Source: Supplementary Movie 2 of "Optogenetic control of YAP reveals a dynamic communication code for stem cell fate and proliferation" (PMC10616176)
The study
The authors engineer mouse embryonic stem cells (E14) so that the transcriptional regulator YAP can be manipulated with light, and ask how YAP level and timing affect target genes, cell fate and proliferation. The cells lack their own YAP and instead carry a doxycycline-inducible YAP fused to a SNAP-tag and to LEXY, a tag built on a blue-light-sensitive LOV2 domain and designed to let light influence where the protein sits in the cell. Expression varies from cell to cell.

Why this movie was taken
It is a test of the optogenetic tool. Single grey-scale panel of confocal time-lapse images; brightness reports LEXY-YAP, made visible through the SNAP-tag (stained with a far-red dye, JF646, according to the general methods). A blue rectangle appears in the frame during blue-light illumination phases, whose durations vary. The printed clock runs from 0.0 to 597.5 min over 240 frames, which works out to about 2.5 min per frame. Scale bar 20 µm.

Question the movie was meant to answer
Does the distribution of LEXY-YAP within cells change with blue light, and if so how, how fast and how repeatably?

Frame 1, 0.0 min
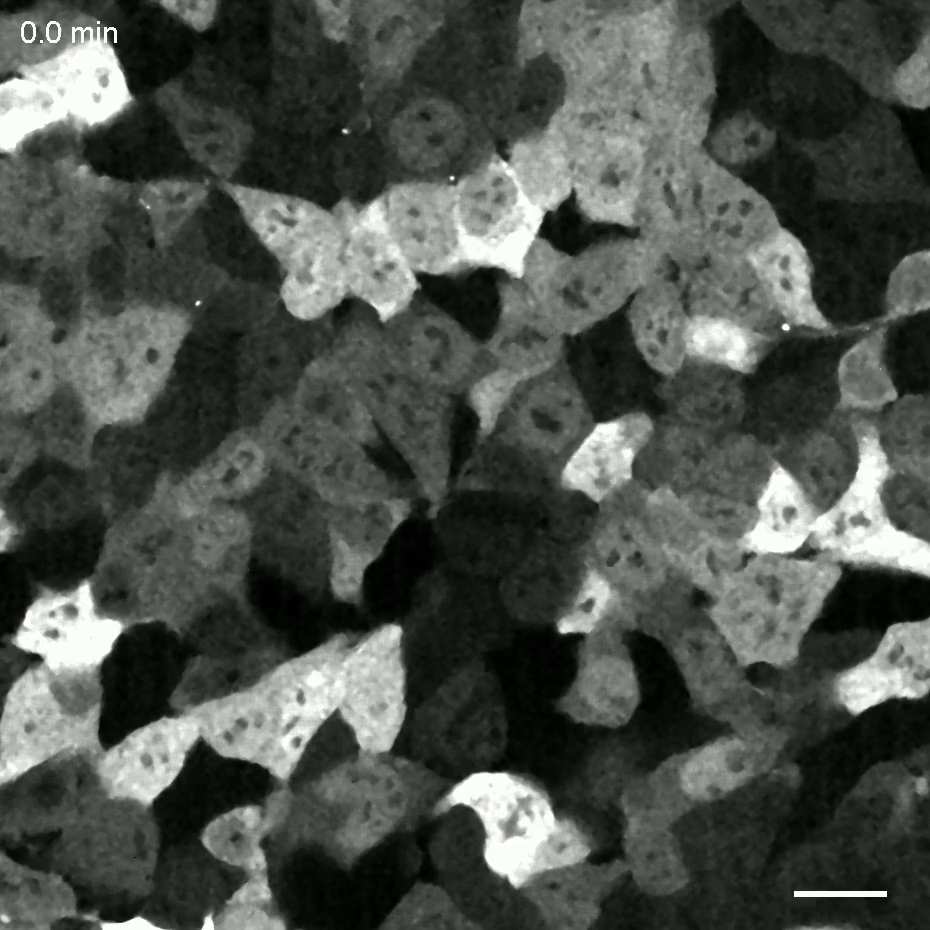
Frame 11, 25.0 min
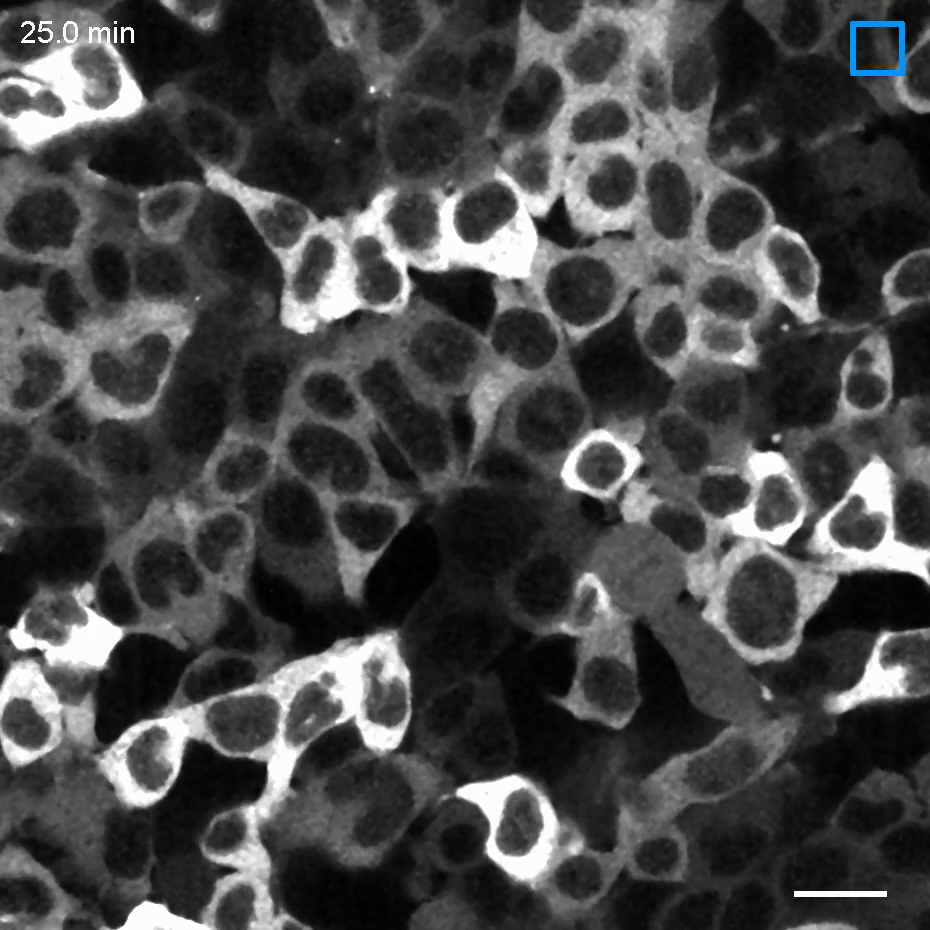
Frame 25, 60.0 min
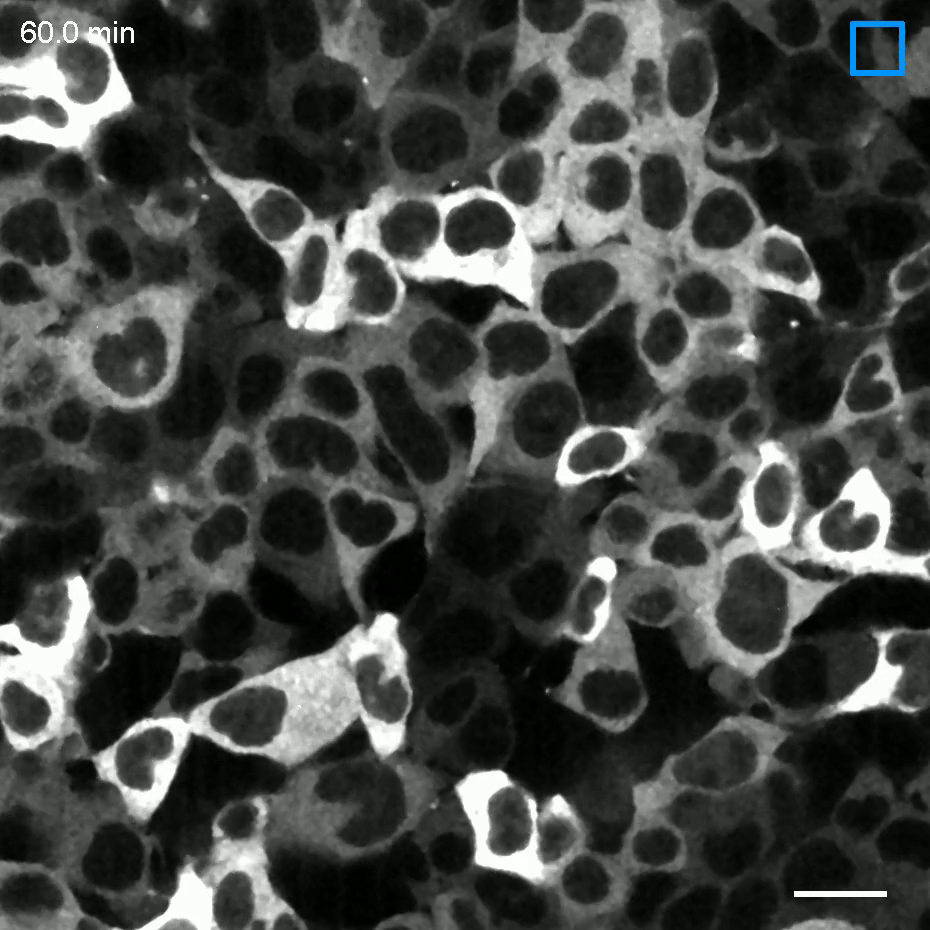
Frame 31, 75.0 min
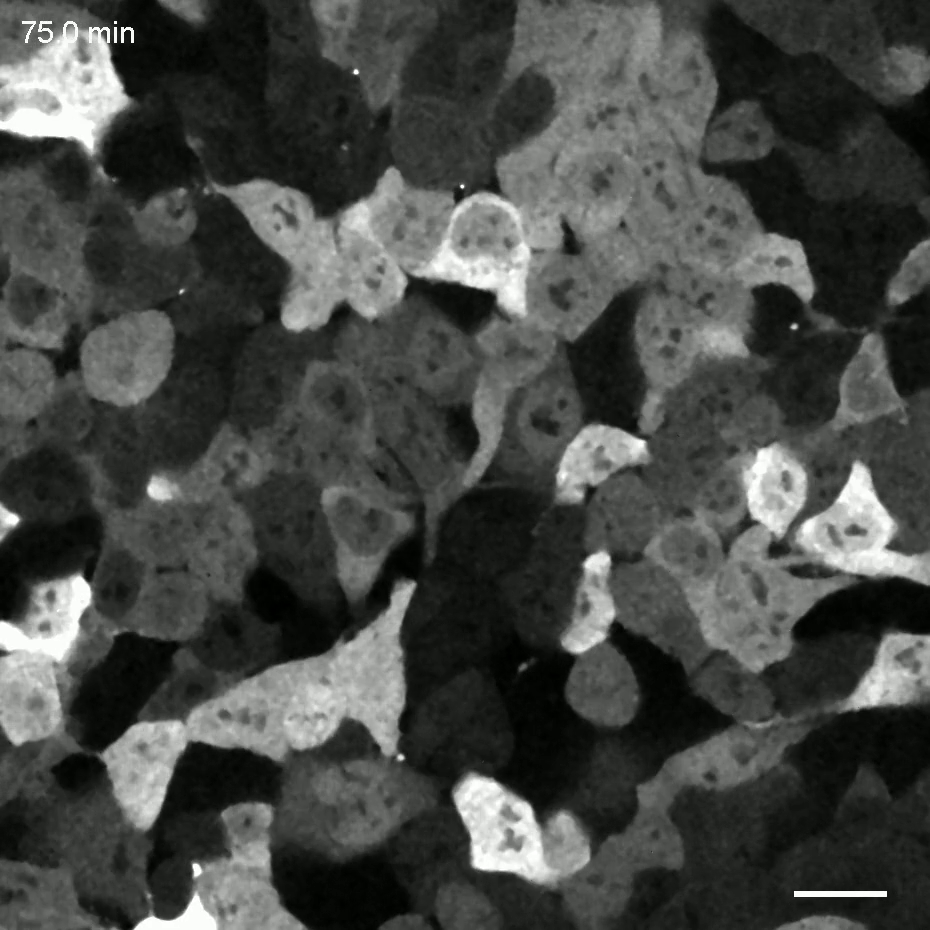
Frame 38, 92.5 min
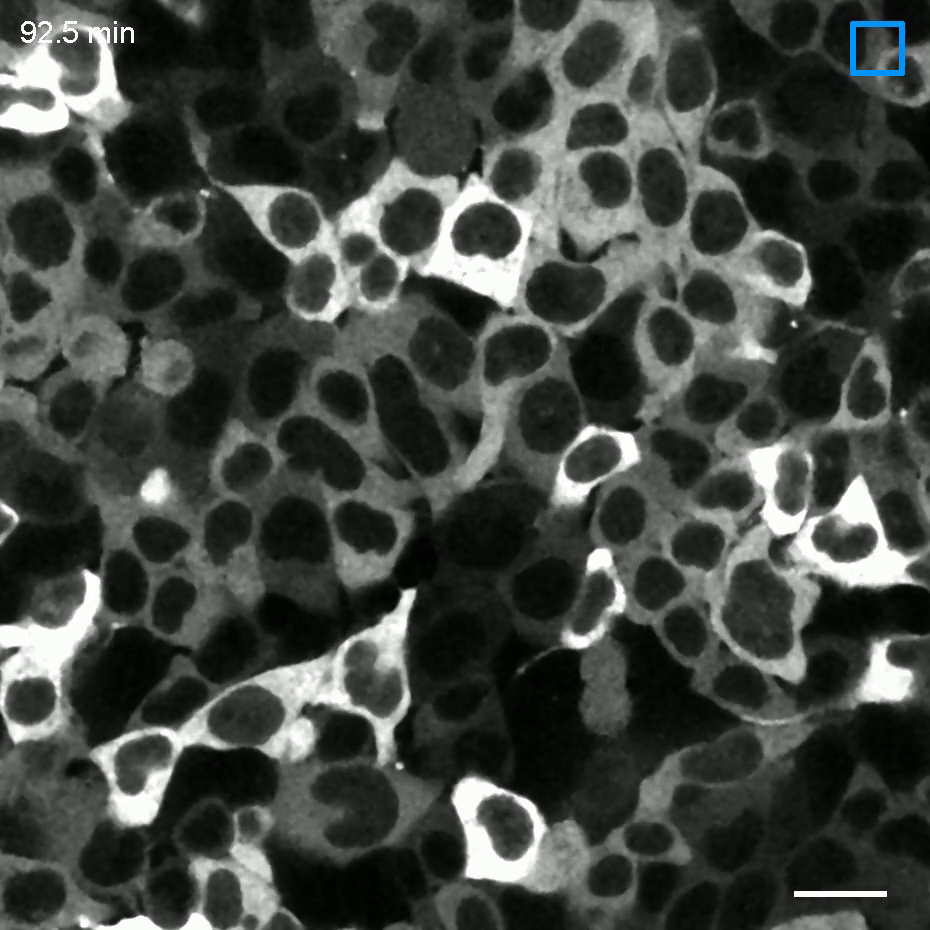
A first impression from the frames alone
Cytoplasm-biased dark balance may persist through a cell lineage and across division. Seen: the cap-shaped cell kept a cytoplasmic excess in the dark at 0, 75 and 117.5 min while most neighbours nearly equalised. After it divided, at least one daughter again stayed below its cytoplasm at 195-197.5 and 327.5 min. A spindle-shaped cell at the same site still showed an excess at 580-597.5 min. Other equally bright cells equalise, and this lineage exports normally under light, so neither expression level nor a failed switch is a sufficient explanation. Inference: an inherited or niche-imposed set-point (Hippo phosphorylation, cytoplasmic anchoring, import capacity). Against this, the lagging daughter was still catching up at 330 min, so slow refilling is an alternative, and I have not proved the late spindle cell's identity.

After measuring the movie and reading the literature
One cell refills its nucleus less than others
One mouse stem cell keeps more light-switchable YAP outside its nucleus than almost all similarly bright cells whenever the light goes off, but after it divides its two daughters are only mildly low and later differ from each other, so inheritance of this balance is not shown.

LEXY-YAP leaves the nucleus in blue light and refills it in the dark. The lead was that one bright lineage refills incompletely and passes this on through division. The decisive test, sisters against random pairs, could not be run: only two pairs were usable, one from a low mother.

The founder half is right, for one cell. Its nuclear share was low in five of five dark windows before it divided: 0.69 of its cytoplasm in frame 1, then 0.60-0.72 against medians of 0.86-0.88. Among similarly bright cells it was lowest in three of the next four windows and second-lowest in one (n=7-17). A bright cell dividing at nearly the same time reached 0.78-0.90. At frame 49 both had equal cytoplasmic brightness and little clipping, yet differed, 0.72 against 0.90, whichever ring was used. The founder refilled as fast as the control, near 5 minutes, but to a lower level. During mitosis its label was as uniform as the control's, so a fixed clump is unlikely.

The founder is not a special kind of cell. Nuclei generally keep their rank from one dark window to the next (rho 0.87-0.95, 12-21 unclipped nuclei, unchanged without the founder). But dark and light ratios also covary (0.56-0.94), and correcting for light ratio and brightness lowers persistence to 0.50-0.94. Constant shape or focus may therefore explain part of it. Variation between cells in YAP import and export is already published (PMC8313864).

The inheritance half is not supported. Both daughters can be followed by eye to the last frame, so the spindle cell is indeed the left daughter. At 195 min they were 0.77 and 0.87, the control daughters 0.87 and 0.86. At 330 min they were 0.75 and 0.78, against 0.81 and 0.82. In the final dark period the left daughter stopped near 0.47 and the right reached 0.67, among other bright cells at 0.57-0.80. That is movement toward the population, then divergence. The left daughter's last value is also the least secure: a featureless nucleus between two bright poles, as overlap in depth would give.

Fig. 1i normalises nuclear traces, which hides each cell's dark balance, and no passage read discusses it. Two other movies cannot test it. Earlier work describes YAP localization resets at mitosis. A nuclear marker, z-stacks, many sister pairs and an inert LEXY cargo are needed. Every proposed mechanism is untested.

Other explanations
1. Slow refilling. Against: tau about 5 min as in controls; F already low in frame 1; DL flat late in the last dark period. About 5%.
2. Clipping or expression level. Against: F 0.72 vs B 0.90 at equal brightness with 1-3% clipping. For: brightness against ratio is negative in 4 of 5 window comparisons (rho -0.35 to -0.68, once +0.03), so it adds to the spread. About 10% as sole cause.
3. Optical geometry. For: F has the largest nucleus of the hand-checked bright cells (area about 2850-3100 vs 2300-2930 for B), so less cytoplasm may blur into it; dark and light N/C covary. Against: across nuclei, area hardly predicts dark N/C (rho +0.03 to -0.24); F and B differ by only 0.02-0.08 in light but by 0.17-0.20 in dark, too much for simple blur (inference). About 25% for F. For DL at the end about 50%: featureless nucleus (p5-p95 51-72 vs 39-101 in DR), no nucleoli seen, bright cytoplasm mainly at two poles.
4. Cell-cycle phase or newborn nuclei. Against for F: B is in the same phase. For daughters at 187-200 min: B's equally new daughters equal DR and exceed DL; one pair cannot decide.
5. Local niche. F's left neighbour read 0.59-0.79 in two to three windows, but its ring touches F; in frame 1 it was 0.89, another neighbour-side bright cell 0.79. Undecided.
6. A sporadic low-YAP phase in DL, like the endogenous pulses of hours in the paper. Fits the late drop; untested.

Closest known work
Nearest: PMC8313864 (opened), optogenetic release of YAP1 in single cells: high intercellular variability of import and export rates, correlated within a cell. Same: cell-specific YAP transport. Left as new: repeated measurement of the same cells' dark balance over successive light cycles, and one division.
PMC7486942 (opened): native YAP in MCF10A; mitosis is a localization reset; N/C through division uses the mean of daughters; no sister set-point comparison in the passages read.
PMC8767199 (opened): mouse embryo YAP; after division of 8-cell blastomeres both daughters are nuclear at first, which argues against simple inheritance, in another setting.
PMC6418128 (abstract only): sister mouse ES cells have correlated transcriptional activity; not localization.
PMC8387026 and PMC4748110 (abstracts only): iLEXY and LEXY tools.

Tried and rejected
Plain-ring N/C picked gaps and dim cells beside bright ones, so cytoplasm was redefined from the light frame. The all-nuclei final list still contains gaps with ratios near 0; only hand-checked bright cells are used from it. DL's first points in window 75-80 (0.57, tau 7.4) disagree with the images and were treated as misregistration. Two other nearby divisions were sought as sister pairs at frame 134, but the matched labels were wrong nuclei, so no sister statistic exists. Persistence from window 10 to 50 had only 7 matched nuclei and was not scored.

